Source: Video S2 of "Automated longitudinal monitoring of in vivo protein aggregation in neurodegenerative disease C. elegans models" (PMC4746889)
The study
The authors build a temperature-controlled microfluidic chip in which single C. elegans are kept in chambers, fed, and imaged repeatedly over days, and use it to follow protein aggregates in disease-model worms.

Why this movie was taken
It documents the worm-handling step used before high-resolution imaging. An AM725 worm (mutant human SOD1-YFP in body wall muscle, an ALS model) is in a culture chamber. In the protocol, 25% w/v Pluronic F127 (PF127), a polymer solution whose viscosity depends on temperature, is injected at 15 °C and the chip is then set to 25 °C. The view is a single transmitted-light panel in greyscale; YFP is not shown. The printed clock runs from 0 to 60 s over 185 frames. No scale bar is given, and it is not stated which chip design is shown or when in the clip the temperature setting changes.

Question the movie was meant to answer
How does the worm's movement behave in PF127 solution during this temperature protocol, and over what time?

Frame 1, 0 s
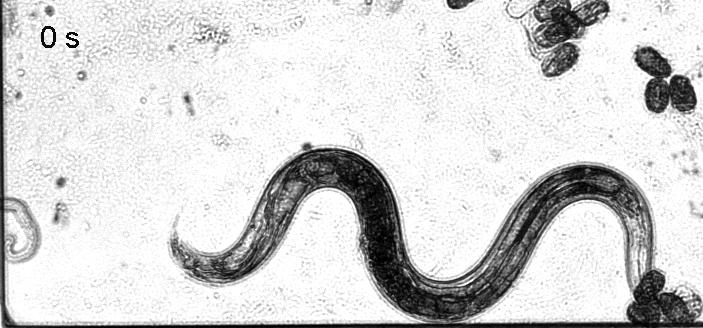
The system is an adult AM725 worm moving by its body-wall muscle, the same tissue that carries the mutant SOD1-YFP. Dorsal and ventral muscles contract in alternation under motor-neuron control, and stretch feedback helps pass each bend along the body. The cuticle and pressurised body cavity act as a skeleton, turning contraction into bending and thrust. External load shapes the gait: in other work, worms swim in water with long, C-shaped bends and shift to slower, tighter S-shaped waves as viscosity rises. PF127 exploits this load: warming drives its polymer chains into micelles that pack into a gel. The test is whether that gel can physically hold a worm still, and how fast, without an anaesthetic.

At 0 s the worm holds a full, smooth S-wave with several alternating bends, so its muscle is producing or has just produced coordinated posture despite the transgene. This crawling-like shape fits an already viscous medium, but one frame cannot show whether the worm is moving or the gel has set. The finely tapered end is the tail; the paler end beside the eggs is probably the head. Embryos lie in clusters nearby and a small curled worm, probably a hatched larva, sits at the chamber wall, consistent with a reproductive adult. SOD1 aggregates cannot be judged here.

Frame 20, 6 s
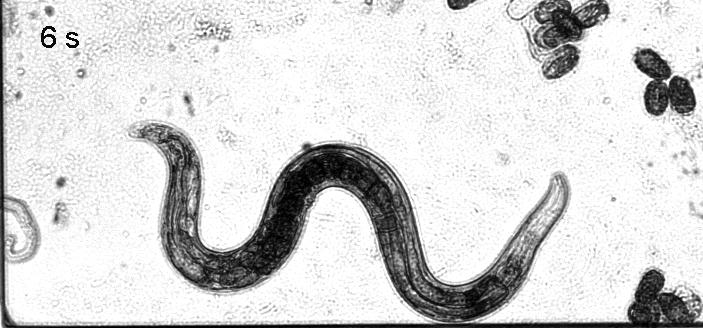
The worm is free to move: after a little over two seconds of near stillness it reverses, with the tail leading and the head pulling away from the eggs. The blunt, clear end shows the mouth and pharynx ahead of the dark intestine, so the earlier head assignment holds. The main mid-body bends stay almost fixed in the chamber while the body slides back through them by roughly a fifth of its length, so along the body the bends run from tail to head. The tail adds a new bend as the bend at the head straightens out.

In other work, AVA command interneurons and A-type motor neurons drive this gait. The nose had rested against the eggs before the reversal, so contact may have triggered it, but a spontaneous reversal is equally possible.

Such low slip means the surroundings strongly resist sideways motion, probably through viscous PF127, with help from the chamber surfaces. The medium still yields to muscle force, so it has not immobilised the worm, and the mutant SOD1 muscle can still drive coordinated locomotion.

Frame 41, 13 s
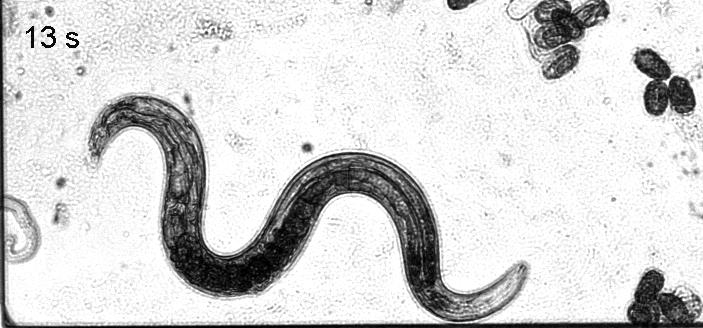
The worm's motor circuit switches direction twice, so it is choosing its moves rather than being stopped by the medium. The reversal ends near 7 s; the head then curls deeply toward the inside of its bend while the body advances by less than a tenth of its length, bringing the thin tail tip forward. The head unbends from about 9 s and the advance fades, and from a little after 10 s the worm backs up again, withdrawing about a sixth of a body length by 13 s as the tail curls into a new bend.

In other work, forward and backward runs reflect competition between AVB/B-type and AVA/A-type circuits, while separate head motor neurons steer. The brief advance and head curl may be exploration or an abandoned turn; no stimulus is evident.

The mid-body bend slips only slightly toward the head while a nearby particle stays put, so sideways resistance remains high. Bends are still deep, and this second reversal is at least as fast as the first, so there is no sign yet of gelled PF127 holding the worm.

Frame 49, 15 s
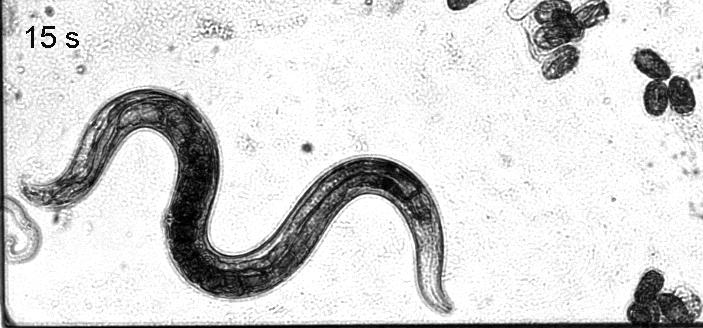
The worm keeps reversing, so the backward run that began a little after 10 s has now lasted about five seconds. The body slides tail-first by roughly a seventh of its length at a fairly steady pace, and a small mid-body bump, probably the vulva, travels with it. The tail straightens and curls the opposite way, starting the next wave, while the bend at the head runs off the front and leaves the head nearly straight. A-type motor neurons are presumably still driving alternating dorsal and ventral contraction.

The mid-body bends drift headward only slightly compared with the distance the body travels, so lateral grip remains high. The surroundings still yield to muscle, with no slowing that would suggest gelation.

The tail has nearly reached the small curled worm, whose loop is slightly dented; it may have moved or been displaced. In other work, posterior touch through PLM neurons promotes forward movement, so contact here could end the reversal.

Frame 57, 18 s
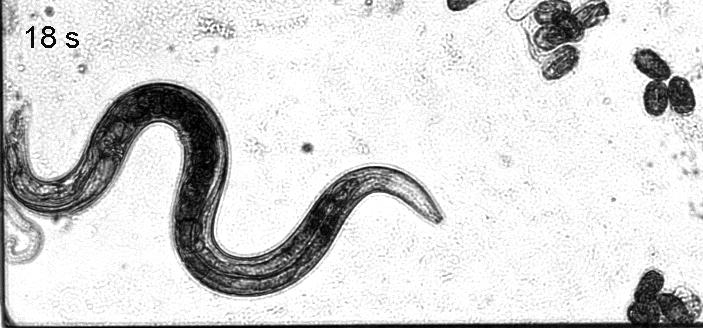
The worm is still reversing, nearly eight seconds after this backward run began, and the chamber wall does not stop it. The tail reaches the wall near 16 s, then turns along it, pressing in the loop of the small curled worm as the rear bend deepens. That turn probably combines the next muscle wave with passive deflection by the wall. Contact with the wall and the small worm has not yet triggered the forward switch I suggested, so the backward command still dominates.

The body slides through the anterior bend by roughly an eighth of its length, while the mid-body bend drifts headward only about a tenth as far. Low slip and similar speed to before show that muscle still overcomes the medium, with no sign of gelation.

The pale head is drawn smoothly into that bend without side-to-side searching. In other work, head movements are suppressed when gentle touch evokes backing (PMC3614513), an effect attributed to tyramine from RIM; whether it acts here is unknown.

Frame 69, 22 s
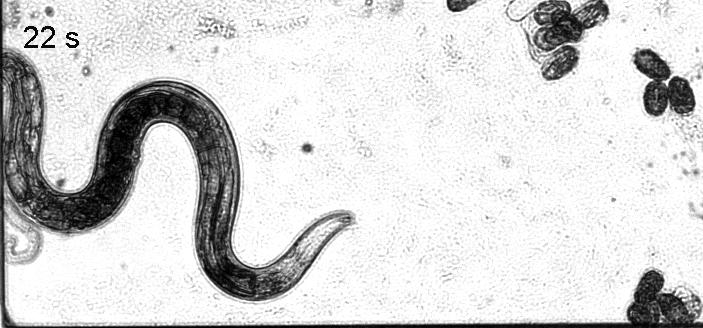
The worm's long reversal is running out: it backs up steadily until about 21 s, then slows sharply and almost stops by 22 s, roughly 11 s after it began. Internal landmarks slide tailward by about a sixth of a body length, most of it before the slowdown, while the main bends barely shift in the chamber.

As backing fades, the head, first straightened by the reversal, bends again toward the ventral side, judged from the probable vulva. Head motor neurons can therefore still steer while the trunk nearly stops. In other work, backing evoked by head touch usually ends in a deep ventral head bend that develops into a turn (PMC3614513). This bend is shallow, so a turn is possible but not established.

The slowdown could reflect waning AVA/A-type drive, resistance at the tail, which now curls out of view along the wall, or stiffening PF127. The head's free bending argues against a gel already locking the whole animal, but local thickening cannot be excluded. Whether movement resumes will help separate these.

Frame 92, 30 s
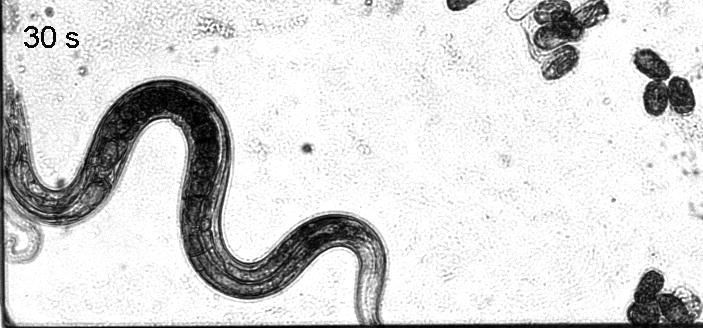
The worm switches to forward crawling, so the pause at 22 s was a change of direction rather than PF127 locking the body. The head's ventral bend deepens into the first bend of a forward wave, and the trunk follows its track. Intestinal landmarks advance by about a sixth of a body length, mostly between 23 and 27 s, as the tail draws along the wall. Drive has probably passed to AVB and B-type motor neurons. The main bends drift only slightly tailward, so slip remains low.

The nose reaches the chamber wall at about 27 s, and the advance soon fades. By 30 s the head has unbent against the wall and the trunk has slid back slightly. In other work, nose touch sensed by ASH, FLP and OLQ neurons can trigger reversal; this small retreat could be its start or simple recoil. The wall explains the stall most simply, although stiffening PF127 could contribute. The head still moves, so complete immobilisation has not occurred. The ventral bend has not closed into a sharp turn.

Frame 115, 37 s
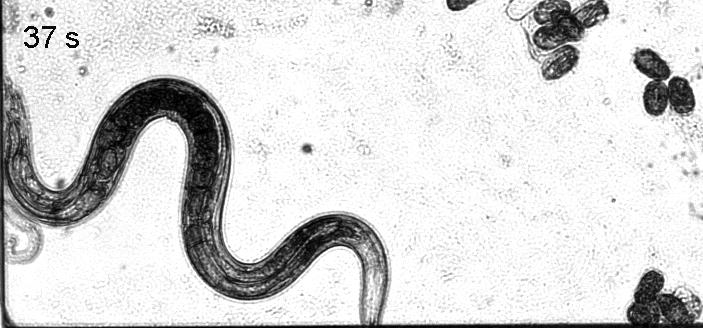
The worm comes almost to rest, and this is the first stop that includes the head. Until about 31.5 s the head still presses slightly forward against the wall; then, at about 32 s, the whole worm slips backward in one step by a little over one percent of its length, most of it within about half a second. The slip does not become a sustained reversal; recoil from the wall or an aborted backward command fits better. From just after 32 s the head, trunk and internal landmarks hardly move, apart from a very slow settling.

At 22 s the head kept bending while the trunk slowed, so this longer, whole-body stillness is better evidence that warming PF127 is stiffening around the animal. In other work, heating packs its micelles into a gel, and viscosity rises sharply at a particular temperature (PMC5839568). A gel with enough yield stress could hold the S-wave even with relaxed muscle, or resist muscles still contracting. The last slip shows that, moments before the stop, the worm could still slide along its own track.

A voluntary pause with the nose against the wall remains possible, since the forward–backward circuits can both fall quiet. Stillness cannot distinguish gel restraint from absent motor drive; its persistence will help.

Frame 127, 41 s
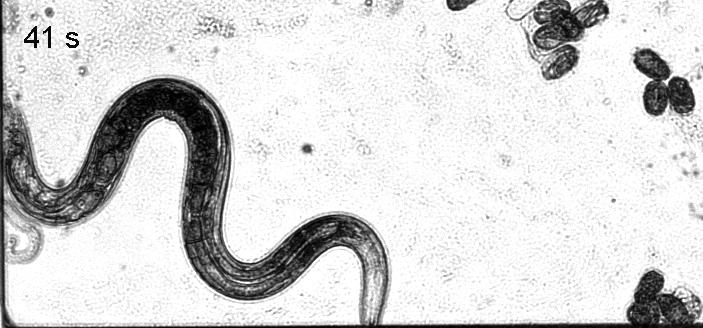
The worm's trunk and head stay locked in the S-wave, now for about nine seconds, but its tail muscle contracts. From just before 40 s the visible posterior shortens toward the head by a few percent of body length, most strongly at about 40.5 s, and the hind gut region bunches up and looks wider and paler. As the tail is drawn headward, the embryos and mid-body creep the other way by about half a percent, so the hind body is shortening from both ends rather than the worm starting to crawl. By 41 s the tail is just beginning to extend again.

A local posterior squeeze fits the posterior body contraction that opens the defecation motor programme. In other work, it repeats about every 50 s: calcium rises in the intestine, and protons released into the body cavity open channels on the overlying body-wall muscle (PMC9374441). Tail withdrawal along the wall is an alternative. No expulsion is seen; the speck by the tail was there before the tail covered it and is only uncovered.

The worm is therefore alive with contractile SOD1-expressing muscle, so the stillness is not general muscle failure. Gel restraint and a locomotor pause both remain possible, and any gel still permits local shortening.

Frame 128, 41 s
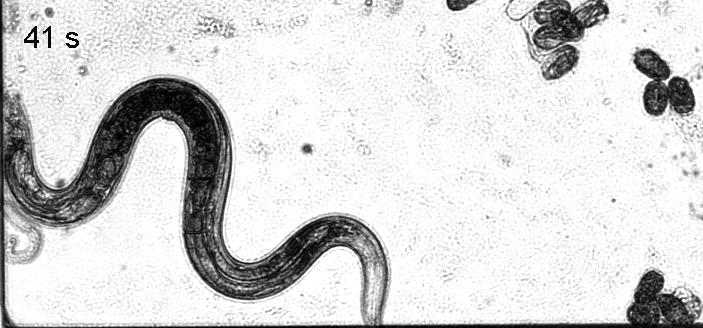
The worm's hind body relaxes, and within the same third of a second the whole animal slips backward along its own track. The tail extends along the wall, and the bunched hind gut region becomes longer and narrower. Head, embryos, gonad and the front of the intestine all shift tailward together, by about one percent of body length in head and trunk and less toward the tail. The mouth draws back from the chamber wall by about half a percent, and the probable vulva moves the same way. The body wall therefore slides with the organs, while the bends stay where they were.

This contract-and-relax cycle strengthens the posterior-body-contraction reading over simple tail withdrawal. In other work, backward locomotion peaks just after this contraction (PMC4657007), so the slip may be a very short reversal tied to the defecation programme. Elastic recoil as the tail pushes out along the wall could also produce it. I see no expulsion.

Muscle can thus shorten and release, and the body can still slide lengthwise, while the S-wave is held. If PF127 is stiffening, it resists sideways bending more than sliding along the existing track; a locomotor pause is still not excluded.

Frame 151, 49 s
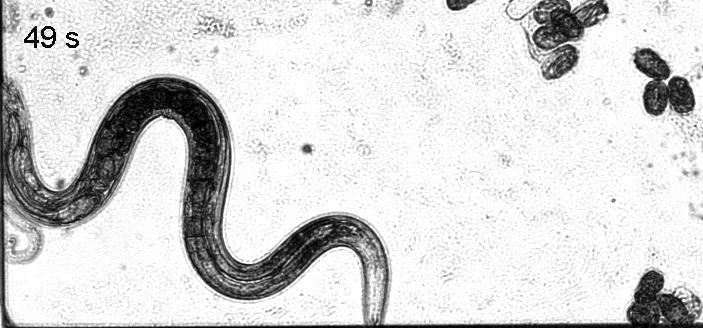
The worm completes a second, separate contraction, this time at the front, and then returns to stillness without resuming locomotion. Its tail has fully extended along the wall by about 43 s. At about 44 s the mouth pulls back from the wall by close to one percent of body length while the trunk behind the anterior bend moves headward by a few tenths of a percent, so the head and neck shorten from both ends. The squeeze is released by about 45 s, with the anterior gut moving back and the mouth only partly returning.

This head squeeze follows the tail squeeze by about 3.5 s. In other work, the defecation programme runs in this order, with an anterior body contraction about 4.5 s after the posterior one (PMC4657007), started by the motor neuron AVL (PMC9374441). Two contractions in sequence make the defecation reading much stronger than the tail squeeze alone, although no expulsion is visible.

From about 45 s no muscle action is evident, even at the head. Freely moving worms tend to crawl forward after expulsion (PMC4657007), and this one does not. Together with an S-wave held for about 17 s, apart from these contractions and the slip, that favours stiffened PF127 resisting body bending. A quiescent motor circuit remains possible, because no failed attempt to bend or crawl is visible.

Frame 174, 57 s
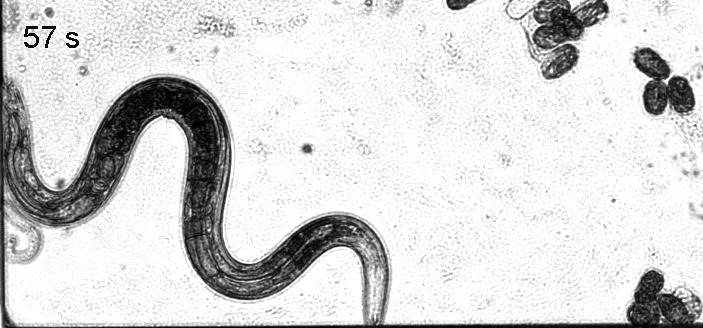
The worm stays held in its S-wave, with no bend travelling and no head steering, so crawling has now been off for about 25 s, broken only by the two defecation-like squeezes and one small backward slip. The head, probable vulva, uterine embryos and tail keep their places through these eight seconds. The anterior gut looks slightly patchier at 57 s, perhaps because its contents shifted or focus changed slightly, but the body wall around it does not move.

No second tail squeeze appears, and none is expected yet if the defecation cycle has its usual period of about 50 s. The lack of contraction therefore does not suggest failing SOD1-expressing muscle.

The small curled worm also stays still, consistent with a shared restraint, although it never moved clearly on its own. Persistence strengthens the case for gelled PF127, which would hold posture without continuous muscle effort. Yet in other work wild-type adults crawl through set 26% w/w PF127 and pause only 4% of the time (PMC6811592), so gel alone need not stop an adult; the chamber surfaces may add friction. A prolonged pause remains possible, since the worm makes no visible attempt to push against the medium.

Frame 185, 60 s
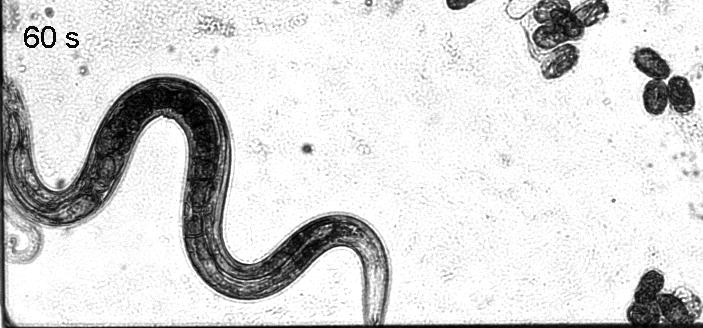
The worm stays immobilised to the end of the clip: its S-wave, head, probable vulva, embryos and tail hold their places through the last three seconds, and no bend or second tail squeeze begins. Small texture changes in the gut are not accompanied by movement of the body wall, so they are no sign of locomotor effort.

Sustained crawling has now been off for about 28 s, from roughly 32 s onward, interrupted only by the posterior squeeze, a one-percent backward slip and the head squeeze that followed. Before that, the same muscles drove repeated reversals and forward crawling, which makes general failure of the SOD1-expressing muscle an unlikely cause. The simplest reading is that warming PF127, probably helped by friction at the chamber surfaces, became stiff enough to resist whole-body bending while still allowing small shortenings and a slip along the existing track.

The movie does not show when warming began, so gelation time cannot be measured. A long voluntary pause is not strictly excluded, and recovery on cooling, which would test reversible restraint, is not shown.

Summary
The worm crawls by passing alternating dorsal and ventral muscle contractions along a pressurised body, with motor circuits choosing direction and the surroundings supplying sideways grip. After a little over two seconds of near stillness it reversed until about 7 s, advanced briefly with a deep head curl until about 10 s, then backed up from about 10.5 to 22 s as its tail met and followed the chamber wall. It crawled forward from about 23 to 27 s until its nose reached the wall, stepped back slightly at about 29 s and again at about 32 s, and stopped. Throughout, the body followed its own track with little slip, so the medium or chamber surfaces resisted sideways motion while still yielding to muscle.

From about 32 s the S-wave stayed fixed. The hind body squeezed at about 40–41 s; as it relaxed, the whole worm slipped back by about one percent of its length; and at about 44 s the head and neck squeezed, releasing by 45 s. The arrest therefore spared local contraction and some lengthwise sliding. Stiffened PF127 probably resisted bending, although a motor pause could look the same.

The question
The movie answers this partly. The worm moves actively for about 32 s, with no progressive weakening of its bends, then ceases sustained locomotion to the end, roughly 28 s. The 0, 15 and 30 s frames show changing position and posture; the 41 and 60 s frames show almost the same trunk and head posture as at 30 s. This fits immobilisation by gelling PF127, and the two squeezes argue against general muscle failure. However, the warming time is not shown, so gelation time is unknown. The stop also followed nose contact with the wall, and there is no unwarmed control or release on cooling. In other work, even 30% w/v PF127 gel at 25 °C slowed adults without fully stopping them unless they were also lightly compressed (PMC5839568), so chamber friction may contribute.

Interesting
First, the tail squeeze, backward slip and head squeeze follow the order of the defecation programme, whose posterior and anterior contractions are about 4.5 s apart in other work (PMC4657007) and about 3.5 s apart here. The gut rhythm probably continues during restraint. I am fairly confident, although there was one cycle and no visible expulsion. Recording several minutes with intestinal calcium imaging would test for a cycle of about 50 s.

Second, the restrained worm shows no visible struggle, although wild-type adults can crawl through set PF127 with few pauses (PMC6811592). The gel and chamber together may block even small bends, or restraint may quiet the motor circuits. I cannot tell which. Calcium imaging of AVA, AVB and body-wall muscle during warming would separate these, with mechanosensory mutants testing whether touch contributes.

Third, the worm crawls with low slip before the arrest, suggesting high sideways resistance early on. I am confident of the low slip but not its cause, which could be viscous PF127, early gelation or chamber confinement. Tracking slip in buffer and in PF127 held at 15 °C in the same chamber, with tracer beads and temperature readout, would distinguish them.

